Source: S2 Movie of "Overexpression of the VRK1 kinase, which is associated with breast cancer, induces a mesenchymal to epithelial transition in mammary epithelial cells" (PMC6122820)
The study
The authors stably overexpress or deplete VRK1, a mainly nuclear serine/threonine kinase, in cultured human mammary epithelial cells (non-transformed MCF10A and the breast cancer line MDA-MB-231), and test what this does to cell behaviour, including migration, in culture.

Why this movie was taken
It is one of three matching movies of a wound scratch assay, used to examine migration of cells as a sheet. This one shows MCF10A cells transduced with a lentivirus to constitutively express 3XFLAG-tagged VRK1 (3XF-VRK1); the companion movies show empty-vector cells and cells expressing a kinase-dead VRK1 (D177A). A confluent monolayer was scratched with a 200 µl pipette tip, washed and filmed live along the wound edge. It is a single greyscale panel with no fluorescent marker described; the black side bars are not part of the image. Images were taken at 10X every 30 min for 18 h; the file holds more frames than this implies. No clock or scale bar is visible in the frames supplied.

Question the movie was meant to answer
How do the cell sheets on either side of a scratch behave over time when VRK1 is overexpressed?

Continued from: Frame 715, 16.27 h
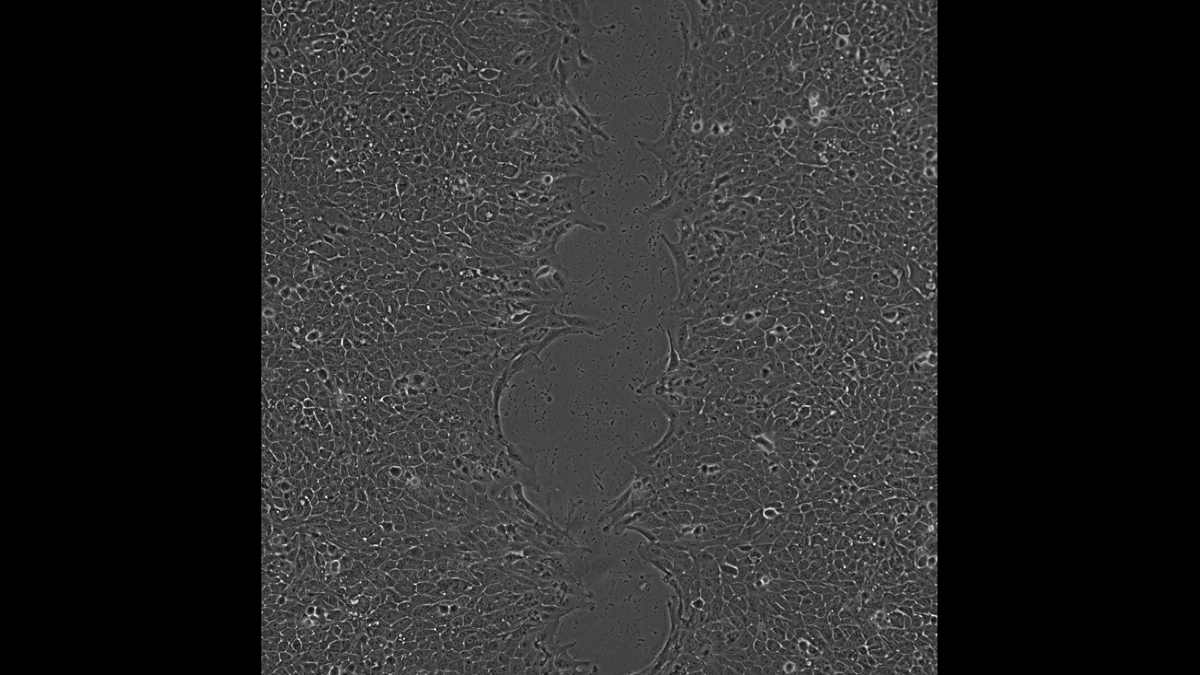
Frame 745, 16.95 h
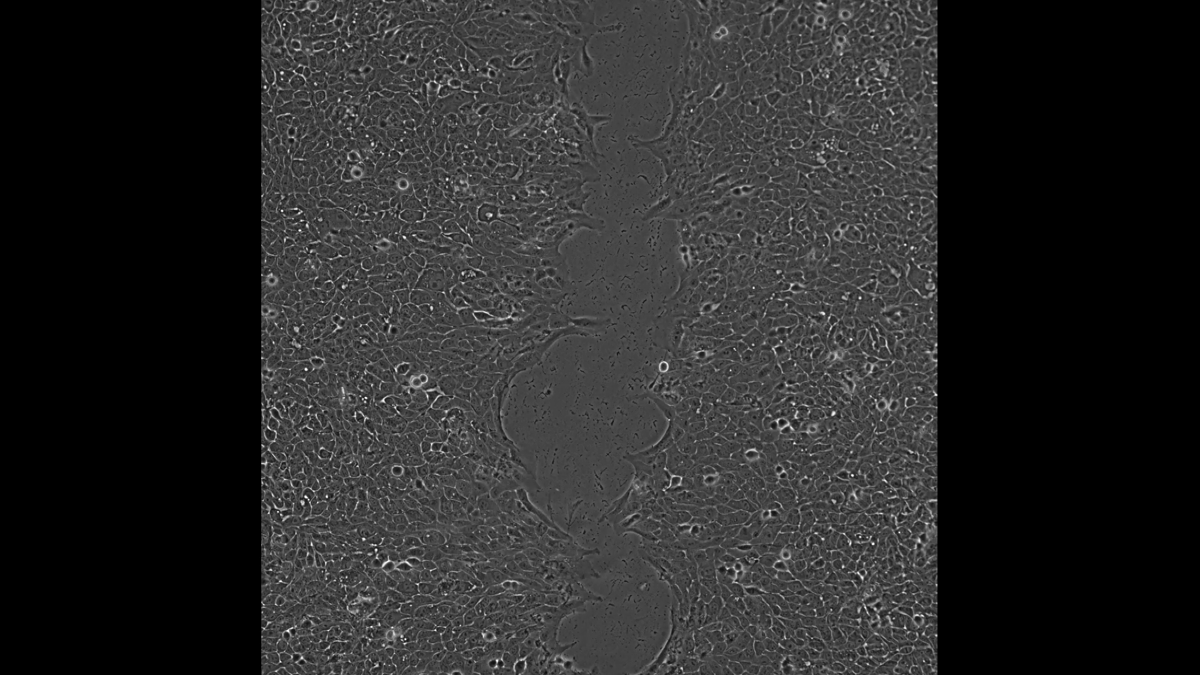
The MCF10A sheets largely hold their fronts while leading cells reshape and a cluster of divisions runs behind them. In the front opposite the fan, a narrow edge cell beside the wound first shortens into a bright, tailed body, then becomes a smooth sphere just ahead of the margin. It has probably released its adhesions for mitosis, though it may be detaching, and its stretch of edge loses a pulling cell. Higher up, the fan-side process trades its slanted tip for one aimed straighter across, and the opposing cell keeps a broad, pointed extension. The fan's tip stays put, and the facing groups below its arc still show no clear contact.

Deeper in the opposite sheet, a bright-edged cell rounds and then becomes a two-lobed pair over successive acquisitions, probably mitosis through cytokinesis; a sphere nearer the upper margin also becomes a pair. The rounded cells there at 16.27 h have flattened, favouring division and re-adhesion. One irregular cluster behind the fan's arc resolves into a bright pair, making death less likely there.

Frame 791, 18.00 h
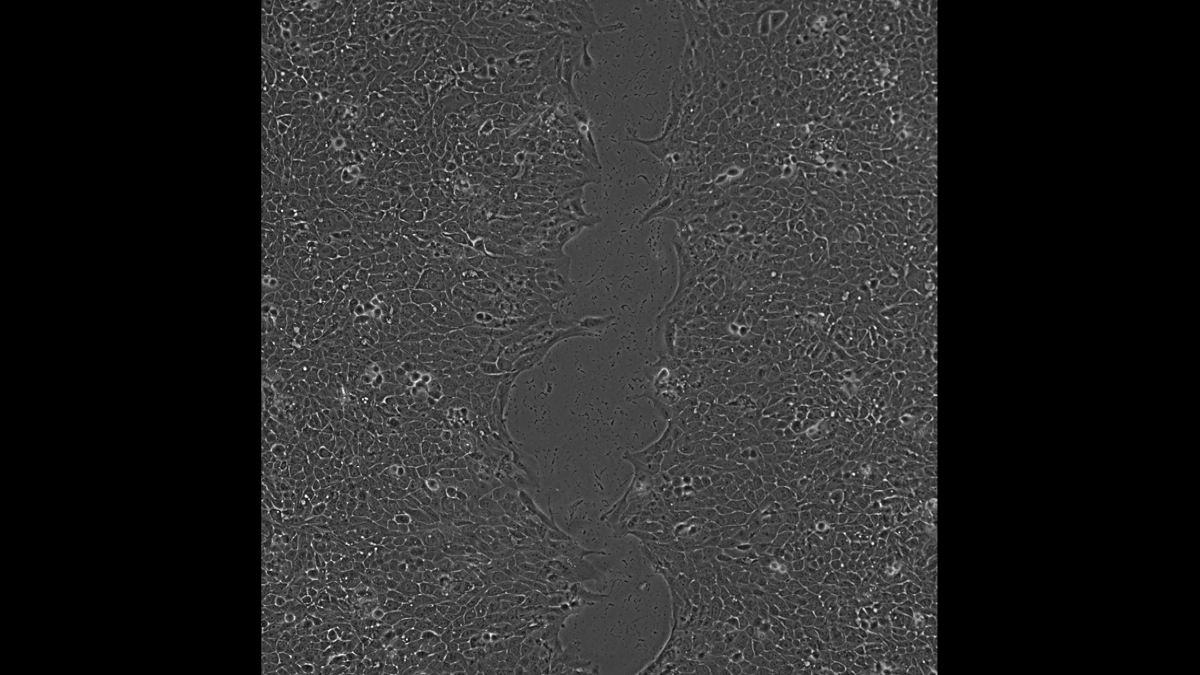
The MCF10A sheets end the recording with the wound narrowed but still open, and leader cells are still gaining and losing their hold. The fan's tip edges forward as its cell body moves up behind it, and the facing lamella below the arc spreads slightly, but no clear bridge forms. Above the fan, the process aimed across the wound withdraws while its cell contracts into a bright, tailed body, probably releasing adhesions. On the opposite front, the edge sphere becomes an irregular cluster and then a bright, elongated outline, so mitosis is less secure and blebbing or detachment is possible.

Behind that front, a rounded cell becomes two-lobed and then dims as a pair, while bright-edged cells nearer the margin resolve into about four bodies, probably neighbouring divisions. The view does not change after 17.64 h, probably a repeated last image.

Overall, leader-driven migration narrowed the gap while divisions probably added cells. Whether excess VRK1 altered either requires the companion movies.

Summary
MCF10A cells narrow the wound as a junction-linked sheet: edge cells grip and pull while followers probably carry tension through cell contacts. For about the first 4 h the margins barely moved (under 4% narrowing); cells re-spread after the scratch and put out only small lamellae. By 5.33 h a few stubs had grown into lasting processes, and from about 6.8 h neighbouring edge cells advanced in groups. By 10.07 h followers converged on a fan-shaped leader group, with smooth arcs beside it. The gap reached half its starting width near 12.0 h and about 40% by 13.8 h.

Later gain slowed to less than a quarter of its peak. Leading cells rounded, several probably divided (7.20–8.11, 10.94 and 13.81–14.45 h), and tips withdrew or were replaced by neighbours. Probable cytokinesis also recurred behind both fronts. At 18.00 h about 30% of the gap remained, with facing tips close at one place but no bridge. Migration probably drove most narrowing; division's contribution was not measured.

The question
The cell sheets overexpressing VRK1 advance from both sides, after a lag, through finger-like leader groups rather than as straight fronts. They remain largely cohesive but do not close the wound. The margins at 0.00 and 4.37 h show the lag, 8.89 h patchy advance, 12.03 h half closure, and 18.00 h the open, scalloped gap.

Beside the companion movies, this sheet is slower. By the 36th acquired image it keeps about 37% of its starting gap, against about 7% in both companions, although their gaps began slightly wider. Cells near its edge move inward at roughly half to two-thirds the companions' speed, and its margins are more scalloped at half closure. This suggests that excess VRK1 slows sheet migration, but each condition is one field. The empty-vector and D177A movies also show the same cells in overlapping views, image for image, so they give one comparison, not two, and cannot say whether kinase activity matters. This file holds 44 acquired images and the companions 36; at 30 min each it spans about 21.5 h, so the labelled hours may be compressed. Closure is slower on either clock.

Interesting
1. The fronts advance faster than the sheet behind them. About half a starting gap width behind the edge, inward flow was about one eighth of edge-cell flow mid-movie and half of it later, and a vesicle-filled cluster shifted less than a tenth as far as its margin. Front rows may stretch, or new cells may fill in behind. I am fairly confident of the gradient, not its cause. Nuclear tracking with and without a division block would test this.

2. Leader cells probably divide without ending collective advance: a rounded leader becomes two bodies, then flattens or yields to a neighbour (7.20–8.11, 10.94, 13.81–14.45 h). Traction may be shared; in other epithelia followers help to select leaders (PMC6110746). I am confident about the replacement, less so about each division. Use H2B and membrane reporters with traction microscopy at 5-min intervals, in all three lines.

3. Smooth arcs lag between leaders, with cells lying along them (12.03–18.00 h). In another epithelium, concave tissue edges carried the strongest actomyosin cable yet advanced faster (PMC4510701), so a cable alone does not explain the lag; weak protrusion along the arcs may. The arcs and their lag are clear; the cable is a guess. Image myosin II and F-actin, then cut the arc by laser and measure recoil.

